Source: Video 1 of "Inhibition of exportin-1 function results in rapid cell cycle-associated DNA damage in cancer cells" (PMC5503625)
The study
The authors treat cultured human cancer cells with selective inhibitors of the nuclear export receptor exportin-1 (such as selinexor), and use fixed-cell staining and live imaging to study DNA damage, the cell cycle and cell fate.

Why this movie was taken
It is a control test of the live reporter, without an exportin-1 inhibitor. HT-1080 human fibrosarcoma cells expressing mCherry-BP1-2 are treated with 10 µM etoposide, a topoisomerase II poison used as a standard DNA-damaging drug. mCherry-BP1-2 is a fragment of the repair protein 53BP1 that can localise to DNA double-strand breaks; it is presumably the grey signal here. Single panel, widefield fluorescence, 20X objective. The printed clock, read as hours:minutes, runs from 00:00 to 10:50, which fits one frame every 10 min. Whether 00:00 is the moment of drug addition is not stated. No scale bar is given.

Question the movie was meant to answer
Does the distribution of the reporter in the cells change during etoposide treatment, and if so, when and how?

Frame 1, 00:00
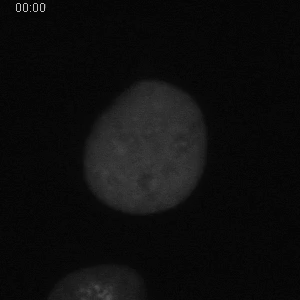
The two HT-1080 nuclei in view, one whole and one partly outside the field, are in interphase, and they begin in different states. In the whole nucleus mCherry-BP1-2 is mostly a mobile-looking, nucleoplasmic pool: the reporter is spread almost evenly inside a smooth nuclear boundary, with a few faint, ill-defined brighter patches and no sharp foci. The darker pockets are probably nucleoli, from which it is partly excluded. The cytoplasm is essentially unlabelled. The neighbour already holds a cluster of bright grains near its centre, which could be pre-existing damage, an early drug response or reporter aggregation; one frame cannot decide.

Topoisomerase II normally cuts both DNA strands, passes another duplex through and reseals the cut. Etoposide blocks resealing, and trapped complexes can become double-strand breaks when they are processed or meet replication or transcription. From other work, ATM signalling then leads RNF8 and RNF168 to ubiquitinate H2A around the break; 53BP1 binds that mark together with methylated H4, concentrating in foci. The experiment asks whether this fragment redistributes in the same way. The whole nucleus offers a nearly focus-free starting point, although it may not be drug-free, since the time of etoposide addition is unknown.

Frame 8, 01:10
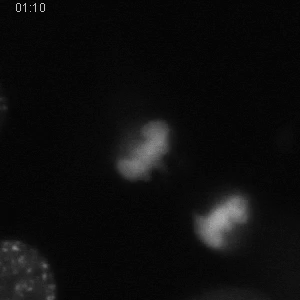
The central cell has gone through mitosis, so its large reporter changes so far belong mainly to the cell cycle. By 00:20 its nucleus had indented and its dark pockets had deepened, fitting late prophase; the "interphase" baseline noted earlier was therefore probably late G2 or prophase. By 00:30 mCherry-BP1-2 filled the whole cell, as expected once the nuclear envelope breaks down, and it stayed diffuse through 01:00. At 01:10 it is concentrated on two parallel, separated daughter chromatin masses, indicating late anaphase or telophase.

In other cells, CDK1 and PLK1 phosphorylation keeps 53BP1 off damaged mitotic chromatin, and PP4 reverses this late in mitosis (PMC6751209). That, with nuclear re-import, probably explains the gathering here. The same smooth chromatin labelling appears in a dividing cell of this study given selinexor instead of etoposide, so it does not show damage foci.

The initial neighbour's central grains became dispersed, discrete foci by 00:20 and persisted at 00:30. At 00:40 the nucleus in its place is smooth, and by 00:50 its reporter fills the cell, so it apparently entered mitosis too and released its foci within 10 min, although only part of it is in view. The many-foci nucleus beside the daughters now is therefore probably another cell.

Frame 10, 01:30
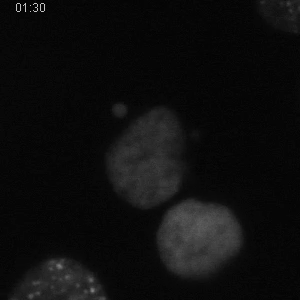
Both daughter cells have left mitosis and are rebuilding G1 nuclei. Within 10 min the compact chromatin masses swelled into rounded, smooth-edged nuclei, then enlarged more slowly by 01:30. This fits chromatin decondensing inside a resealed envelope while import draws in protein and water. mCherry-BP1-2 dims as it spreads, probably through dilution in a larger volume, though bleaching may contribute.

One daughter has a small, round, labelled body beside its nucleus, hazy at 01:20 and distinct at 01:30: probably a micronucleus around a missegregated chromosome or fragment. It lies on the side away from the sister, so a chromosome left near the pole is a possible source. Etoposide damage could cause this, but cancer cells also missegregate spontaneously.

Neither daughter has sharp foci, while the neighbour remains studded with them and another focus-bearing nucleus enters view. The daughters may simply need more time; in other cells, topoisomerase IIα is also low in early G1, giving etoposide fewer targets.

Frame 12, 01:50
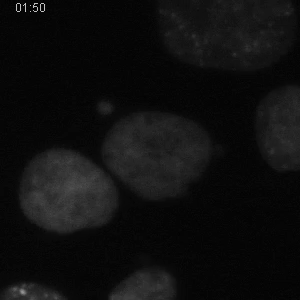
The daughter cells are settling further into G1, their nuclei broadening and dimming while the pair rearranges. The brighter sister nucleus presses against its partner at 01:40, then lies on another side of it by 01:50, a swing of roughly 65–70°. HT-1080 cells are motile, so this probably reflects actomyosin-driven re-spreading after division; without visible cell edges, whole-cell movement and nuclear repositioning cannot be separated. The broader outlines fit continued nuclear growth plus flattening as the cells spread.

The probable micronucleus persists, and a fainter body stays on the opposite side of the same nucleus, possibly a second one. Faintness could mean little DNA, poor import or defocus.

mCherry-BP1-2 remains diffuse in both daughters, without convincing foci. A larger nucleus now in view carries many small foci, while others, including a smooth, partly visible nucleus that has just appeared near the daughters, carry few or none, so the response differs among cells. Cell-cycle stage is a plausible cause: S/G2 cells usually have more topoisomerase IIα and replication forks that convert trapped complexes into breaks (PMC3820710).

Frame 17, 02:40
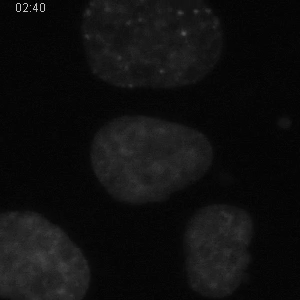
The large focus-bearing nucleus and the new daughters continue to respond differently. In the large nucleus, mCherry-BP1-2 foci stand out more strongly by 02:40, with the clearest change after 02:30, while their density over the visible area hardly changes. This could reflect reporter accumulating at persistent breaks, but more of that nucleus is now in view and a focus change would also sharpen many foci at once. Net repair of weaker sites is not shown.

The daughter nuclei remain without convincing foci about 90 min after anaphase. Their reporter has become mottled, probably following reorganised G1 chromatin and nucleoli, and the sister has grown, elongated and begun to leave view. A smaller, smoothly mottled nucleus that entered at 01:50 now lies beside the central daughter; it is a third cell, not the sister, and its size and texture suggest that it too may have divided recently.

The presumed micronucleus drifted around its nucleus until 02:20, but its identity is then lost: the body at 02:30 matches the fainter companion better in size and brightness. That body ends well away from the nucleus, so the earlier assignment to this daughter is less secure; unlabelled cytoplasm hides which cell holds it.

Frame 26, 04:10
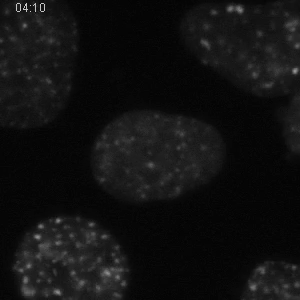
The central daughter nucleus is now developing discrete mCherry-BP1-2 foci, so its earlier lack of response was a delay. Weak grains at 03:20 become clear foci by 03:40 and numerous sharp ones by 04:00–04:10, nearly 3 h after anaphase; well-contrasted foci rise from about 10 at 03:20 to 35 at 04:10. The gradual rise over several frames argues against a simple focus shift. The true sister left view by 03:00, so whether it responded at the same time is unknown. The smaller nucleus that passes close by is the third cell; it stays mottled with only weak grains through 04:00.

Etoposide probably traps topoisomerase IIβ, which other cells express even when not dividing; transcription and proteasomal processing could then expose breaks that recruit 53BP1 (PMC3820710). Damage inherited through mitosis is possible, but classically gives large 53BP1 bodies in G1 (PMC5751214). S-phase entry seems early.

The large neighbour keeps its foci. Nuclei entering view carry far brighter foci, some apparently clustered, but their histories are unknown.

A small round body touches the third nucleus at 03:00 and then moves away from it through 03:30. It cannot be linked to the presumed micronucleus of the daughter, and its owner is unknown.

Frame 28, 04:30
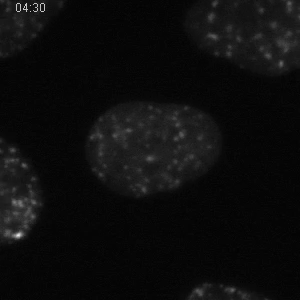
The central daughter's damage response is still strengthening. Many foci keep their relative positions from 04:10 to 04:30, including the one near mid-nucleus and a close pair to one side, while they become brighter against an unchanged nucleoplasm: well-contrasted foci rise from about 35 to 47, and the brightest gain roughly a third in contrast. Such persistence fits mCherry-BP1-2 held on modified chromatin around breaks that move little, and argues against random grain or purely transient binding. In other cells, 53BP1 molecules exchange within seconds to minutes while the focus itself endures, so these are probably maintained sites with continuing turnover. Because weak grains become strong more than new ones appear, most of the gain is probably further recruitment to existing sites; a small focus change could contribute.

The strongly labelled neighbour keeps a dense patch of foci throughout, and a brighter cluster at its nuclear edge, in view from 04:20, remains at 04:30. Clustered breaks or overlapping foci could both produce this. It slides about 0.8 of a daughter-nucleus length past the daughter in these 20 min, while the neighbours on the far side shift far less, so this damaged cell apparently remains motile.

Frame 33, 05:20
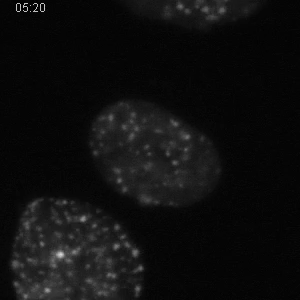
The central daughter keeps its damage foci while its nucleus turns by roughly 25–30°, mostly before 05:00. Groups of foci turn with the nuclear outline, which fits mCherry-BP1-2 anchored to chromatin. Cytoskeletal forces, through nuclear-envelope linkers or by turning the whole cell, probably drive this. After 05:00 neighbours on opposite sides shift the same way relative to the daughter, so much of that apparent movement is probably its own migration, with the view following it.

The foci keep brightening, the strongest gaining about a fifth in contrast since 04:30, while their number holds at about 45–50 until 05:10. Further recruitment to maintained sites fits this. Only at 05:20 does one end of the nucleus look sparse and the count of clear foci dip to about 40. Small breaks may have been repaired or foci may have merged, but a tilt or focus change in a single frame could hide foci as well, so net repair is unproven.

A larger neighbour, now mostly visible, carries far more foci, including one very intense site. Greater damage is plausible, perhaps from S/G2, but higher reporter expression could also brighten it.

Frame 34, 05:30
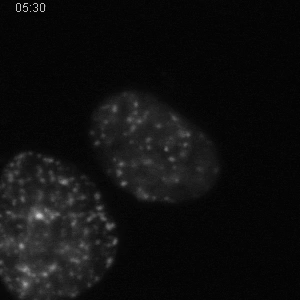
Both damaged nuclei keep their response while the cells rearrange, with no clear gain or loss of foci in these 10 min. In the large neighbour, the most intense mCherry-BP1-2 site, its hazy surroundings and the chain of foci along the edge facing the daughter remain recognisable. The edge foci turn by roughly 10° about that bright site, whereas some others turn less, so the nucleus probably rotates and deforms slightly, carrying chromatin-bound reporter with it. More of this nucleus is now visible, confirming that its damage response is spread throughout.

The central daughter retains its main focus groups and one sparse end, so the apparent thinning suspected by 05:20 has not visibly continued. Its outline keeps nearly the same length and width while it turns a few degrees further.

The large neighbour shifts by about a third of a daughter-nucleus length relative to the daughter, and the opposite neighbour leaves view in the same direction, again suggesting that the tracked daughter is migrating. Etoposide damage has therefore not visibly stopped motility.

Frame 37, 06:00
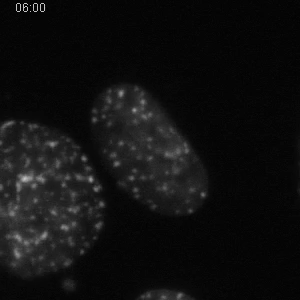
Both damaged nuclei keep their mCherry-BP1-2 foci while the cells keep moving and reshaping. The central daughter nucleus turns by roughly 15–20° and becomes longer and narrower, most clearly by 06:00. Cytoskeletal tension or squeezing between cells probably drives this; tilt could contribute. Its formerly sparse end gains foci from 05:40, so the earlier thinning there cannot be read as lasting repair. Sites may have rotated into focus, or continuing etoposide action may have added breaks.

In the large neighbour, the very intense site resolves by 06:00 into an angled row of foci bordering a darker area, so it was probably several clustered sites rather than one exceptional break. The dark area may be a nucleolus, with damaged chromatin along its rim, though a nuclear fold could look similar.

After 05:50 this neighbour shifts markedly while the daughter and a newly entering focus-bearing nucleus barely do, suggesting its own motility. The faint round body beside it may be a micronucleus, but its history is unseen.

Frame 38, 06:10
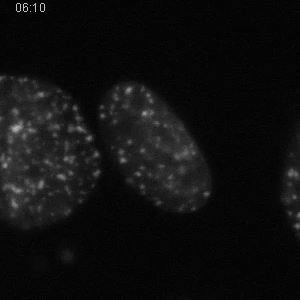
The large damaged neighbour is migrating past the daughter with its mCherry-BP1-2 pattern almost intact. Its nucleus slides about a third of a daughter-nucleus length in 10 min and turns only about 5°, and the bright cluster, edge foci and lower foci travel together. That fits reporter held on chromatin while actomyosin probably carries the nucleus with the cell. The daughter barely shifts, a second focus-bearing nucleus moves further into view, and the one that had just entered leaves again. Such unlike directions support independent motility of these damaged cells.

The angled row beside the dark area has become less distinct although its bright site remains, so the nucleolar-rim reading is weaker; a small tilt or focus change may explain this. The faint round body follows the large nucleus but covers only slightly over half the distance. It could be a micronucleus lagging in the same cytoplasm, but could also belong to another cell.

The daughter keeps its main foci while narrowing slightly, with no clear net repair or new damage.

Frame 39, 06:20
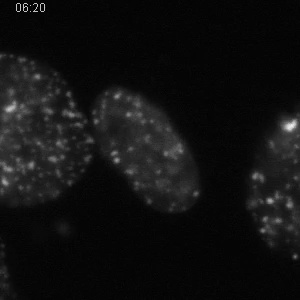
The damaged cells keep migrating independently while their mCherry-BP1-2 foci persist. Relative to the daughter, the large neighbour slides on past by about one-seventh of a daughter-nucleus length, and the cell on the opposite side closes in by a similar amount. A paired focus near that approaching nucleus's edge travels with it, again fitting reporter held on chromatin.

More of the approaching nucleus is now visible, and its response is uneven: a very intense cluster sits at one end, separated from its other foci by a sparser region. This could be closely packed or merged repair sites, locally stacked chromatin, or a reporter aggregate. Its formation was not seen, so it cannot be called a new response.

The faint round body, which lagged before, now moves in the large neighbour's direction and slightly farther, strengthening the case that both share one cytoplasm, as a micronucleus would. The daughter nucleus shortens slightly and keeps its main foci; some look softer, probably from tilt or focus rather than repair.

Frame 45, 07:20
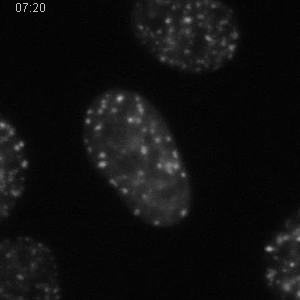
The central daughter sustains its damage response about 6 h after anaphase. Its mCherry-BP1-2 foci stand out more sharply against the nucleoplasm, especially after 07:00, and the close pair on one edge, the opposite cluster and the rim foci persist as the nucleus turns about 10°. Edge foci in the large neighbour also sharpen, so better focus probably contributes. The daughter's total nuclear reporter also rises, by about a fifth since 06:20, so more mCherry-BP1-2 is available to both foci and nucleoplasm. This probably reflects continued synthesis in a growing interphase cell; it also means that stronger foci need not mean more breaks. One end keeps mainly rim foci; without a lasting trend, this does not establish repair.

The daughter nucleus broadens early, and foci on opposite sides lie roughly 15% farther apart, as if their chromatin spreads with it. Flattening or interphase growth could do this.

The large neighbour separates after 06:40 and has nearly left by 07:20, while another focus-rich cell arrives and a weaker one approaches, so motility persists. Before leaving, its bright row again borders a rounded dark area, restoring some support for the nucleolar-rim reading. The possible micronucleus moves the same way until 06:40, then is lost, leaving its identity unresolved.

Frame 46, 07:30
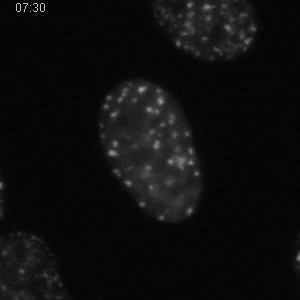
The central daughter cell keeps its damaged chromatin organised as before while its nucleus turns another 7–8°. Nearly all the mCherry-BP1-2 foci, from the close pair to the opposite cluster and the rim sites, turn with it, so continued anchoring to chromatin explains the movement better than redistribution of reporter between sites.

Small local changes ride on this. A short row of foci near one end becomes more compact and brighter, while one focus separates from the lateral cluster as the nucleus broadens by about 5%. Merging repair sites or local chromatin movement could do this, but a slight roll of the nucleus would also change their apparent spacing. Neither net repair nor new damage is shown.

The focus-rich neighbour at the daughter's more densely studded end drifts and turns similarly, perhaps by chance or through contact. The two flanking neighbours withdraw in opposite directions, so the separation cannot be a field shift alone: at least some damaged cells are still crawling.

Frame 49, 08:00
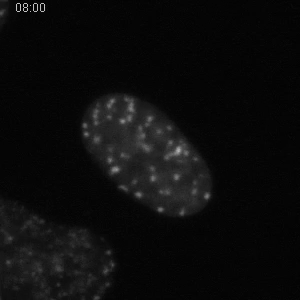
The central daughter cell keeps a sustained damage response while its nucleus turns steadily by about 25°, roughly 8° every 10 min, now in the opposite sense to the turn of the previous interval. Foci on opposite sides and ends keep nearly the same separations, so mCherry-BP1-2 is carried with a nucleus turning almost as one body. A clean reversal fits changing cytoskeletal forces on the nucleus better than a steady spin.

At the more densely studded end, foci draw out into short chains by 07:50, perhaps reflecting local chromatin movement. Hazy patches in the sparser half become discrete foci by 08:00, while a mid-nuclear focus spreads and dims. Such opposite changes suggest a slight roll or focus change, though new recruitment remains possible. Net repair is again not shown.

The focus-rich neighbour sweeps past, fastest after 07:40, while a large, indented nucleus with weaker, finer foci advances the opposite way. Both pass in the sense of the daughter's turn, but the first travels much too far for tight coupling; damaged cells remain motile.

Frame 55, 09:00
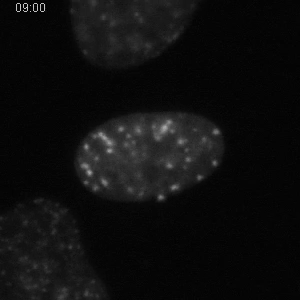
The central daughter cell keeps its damaged sites while its nucleus turns a further 50–55°, slowly until 08:20 and then by roughly 10–15° every 10 min. The lateral cluster and the rim foci end with almost the same spacing, so mCherry-BP1-2 remains bound to chromatin carried by a nearly rigid nucleus.

At 08:20 the nucleus is narrower and one whole flank appears empty, but its foci return in the same order by 08:40. Synchronised repair followed by new damage at the same places is very unlikely; a transient roll or tilt out of focus explains it better, and further weakens the idea that earlier thinning was repair. The lateral cluster opens into a bar with a side branch, probably several sites seen from a new angle.

One pre-existing rim focus bulges past the outline from 08:50, possibly a small nuclear bud carrying damaged chromatin, though an edge-on focus could look similar.

A dimmer nucleus with weak foci crosses past the daughter, so responses remain uneven and cells motile.

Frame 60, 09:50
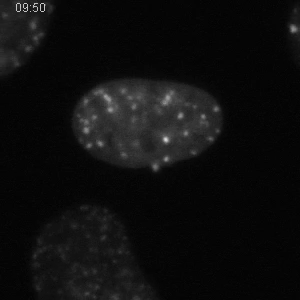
The central daughter cell holds its damage response, but its steady nuclear turning gives way to rocking: the nucleus swings one way, back by 09:40, then again by 09:50, for a net turn of only about 8–10°. Opposing cytoskeletal pulls probably drive this. The lateral bar and distant rim foci keep nearly the same separations, so mCherry-BP1-2 stays chromatin-bound.

The protruding rim focus persists through these orientations without detaching, which favours a small nuclear bud over an edge-on effect; whether it contains broken DNA is unproven.

One mid-nuclear focus brightens from 09:20, looks double at 09:30, and is a single intense spot by 09:40–09:50. Two repair sites may have clustered or gained 53BP1, although overlap after a slight roll could look alike. Other sites soften, so neither net repair nor added damage is shown.

In the last 10 min all three neighbours shift the same way relative to the daughter, by unequal amounts, suggesting that it is still migrating while they also move.

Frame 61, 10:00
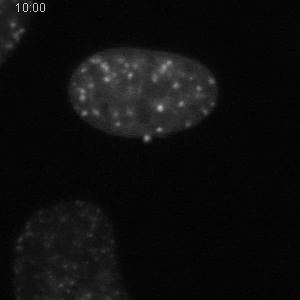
The central daughter cell keeps its damage response while apparently migrating as a largely intact nuclear unit. Its nucleus moves roughly toward the flank carrying the lateral bar; the two neighbours still in view shift the opposite way relative to it, by about a sixth to a fifth of a daughter-nucleus length. This again favours the daughter's own crawling over unrelated neighbour movements. The rocking has nearly stopped: the nucleus turns only 2–3°, and its foci travel with it, as expected for chromatin-bound mCherry-BP1-2.

The intense mid-nuclear site remains single, supporting a lasting cluster over brief overlap, though two unresolved sites remain possible. Beside the bar, a hazy spot sharpens into a short extension, and two other weak patches become clearer; a slight focus change is as likely as new recruitment. The probable nuclear bud remains attached or very close.

The finely speckled neighbour turns about 12–15° and keeps its weaker foci, so cells still differ in response.

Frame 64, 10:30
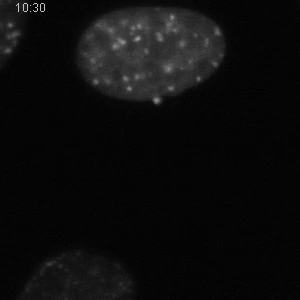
The central daughter cell keeps its damage response while it and the finely speckled neighbour move apart, separating by about 0.6 of a daughter-nucleus length, mostly after 10:10. The daughter continues toward its bar-bearing flank and speeds up, while the neighbour goes the opposite way and turns by roughly 30°, so field drift alone cannot explain this. Crawling is likely, though nuclear repositioning inside unlabelled cytoplasm could contribute.

The daughter nucleus turns another 7–8°, mainly in the last 10 min, and its rim foci keep their spacing along its length. Across the bar-bearing half, sites spread by roughly 10%, and the bar opens into separate spots, supporting the earlier view that it was several sites.

The foci stand out about a fifth less against the nucleoplasm than at 10:00, although nearly as many remain. The nucleoplasm itself is slightly brighter, as the nuclear reporter content goes on rising, and the intense mid-nuclear site broadens and dims at 10:30 while foci elsewhere sharpen. A larger free pool plus a roll or focus change explains this better than selective repair. The probable nuclear bud stays at the rim, neither detaching nor merging.

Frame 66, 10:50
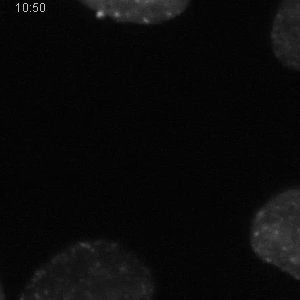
The central daughter cell still carries its damage response as it leaves view, about 9.5 h after anaphase. Its nucleus turns about 30–35°, faster after 10:40, yet the visible rim foci and the probable bud keep their mutual spacing within a few percent, again fitting mCherry-BP1-2 held on chromatin. The bud stays attached or very close throughout.

The daughter continues away from the finely speckled neighbour. Another nucleus, dim and without clear foci, enters moving the opposite way, while a nucleus with many small foci also arrives, so crawling better explains this than field drift. The speckled nucleus also turns, and its weak edge foci move with it.

The film therefore answers that the reporter does redistribute: in this daughter from diffuse to focal about 2–3 h after anaphase, then persistently, with no return to the diffuse state. Responses remain uneven between cells. Persistence could mean unrepaired breaks or continued etoposide trapping balanced by repair; without untreated cells here, some spontaneous foci cannot be excluded.

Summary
Etoposide traps topoisomerase II on cut DNA. In other cells, the resulting breaks modify nearby chromatin, which then recruits 53BP1. At 00:00 the central HT-1080 cell holds mCherry-BP1-2 as a nearly even nuclear pool, while a neighbour already has central grains. The central cell enters mitosis: the reporter fills the cell by 00:30 and gathers on separated daughter chromatin at 01:10. The focus-bearing neighbour apparently follows, losing its foci by 00:40 and filling with reporter by 00:50, as expected if mitosis releases 53BP1 from breaks. The daughters rebuild smooth G1 nuclei, one with a probable micronucleus nearby; the sister leaves view by 03:00, still without convincing foci. In the tracked daughter, weak grains appear at 03:20, become clear foci by 03:40 and numerous by 04:10, and the number levels off at about 50 from 04:30. It keeps its foci until it leaves view at 10:50. The array travels with the turning nucleus, so the reporter is probably held on chromatin, where continued trapping may balance repair. Apparent losses of foci often reversed as the nucleus turned, so net repair was not shown. Meanwhile its nuclear reporter content more than doubles between 03:20 and 10:30, to about the mother's starting level, probably through interphase growth. Neighbours responded unequally, and many cells apparently kept migrating.

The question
Yes, the reporter redistributes. In the tracked lineage it goes from diffuse (00:00) to whole-cell during mitosis (00:30), onto daughter chromatin (01:10), back to diffuse in early G1, and then to foci from 03:20–03:40. Foci are numerous at 04:10, most contrasted around 07:30–08:00, and still present at 10:50. The early shifts belong to mitosis, and similar telophase labelling appears in a cell of the same study treated with selinexor instead; the later foci fit a damage response. The authors' caption describes rapid damage on exit from mitosis; here the full response takes about 3 h. The movie shows the change clearly but answers only partly whether etoposide caused it. The time of drug addition is unknown, no untreated cells are shown, some neighbours had foci early, and only one daughter is followed through the response.

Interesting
1. The tracked daughter acquires foci about 2–3 h after anaphase, while neighbours already carry them. Early G1 may offer etoposide few topoisomerase II targets, or 53BP1 recruitment may lag. The delay is fairly certain for this one cell; its cause is a guess. Following both sisters in many cells, cell-cycle reporters, γH2AX staining at timed intervals after mitosis, and TOP2A or TOP2B depletion would separate these.

2. One rim focus bulges from 08:50 and stays attached or very close through 10:50. It could be a nuclear bud holding damaged chromatin and a possible micronucleus precursor. Confidence is moderate that it is a bud, low that it holds breaks. Confocal stacks with DNA, lamin B1 and γH2AX labels would test this.

3. The damaged nucleus turns about 70° one way by 07:30, swings back by nearly 80° by 09:10, most of it between 08:20 and 09:00, and then rocks, with focus spacing largely kept. The rotation and its reversal are clear; cytoskeletal driving is probable, and any link to damage is unknown. Untreated controls, dominant-negative KASH and dynein inhibition, with a cell-membrane marker, would test both.

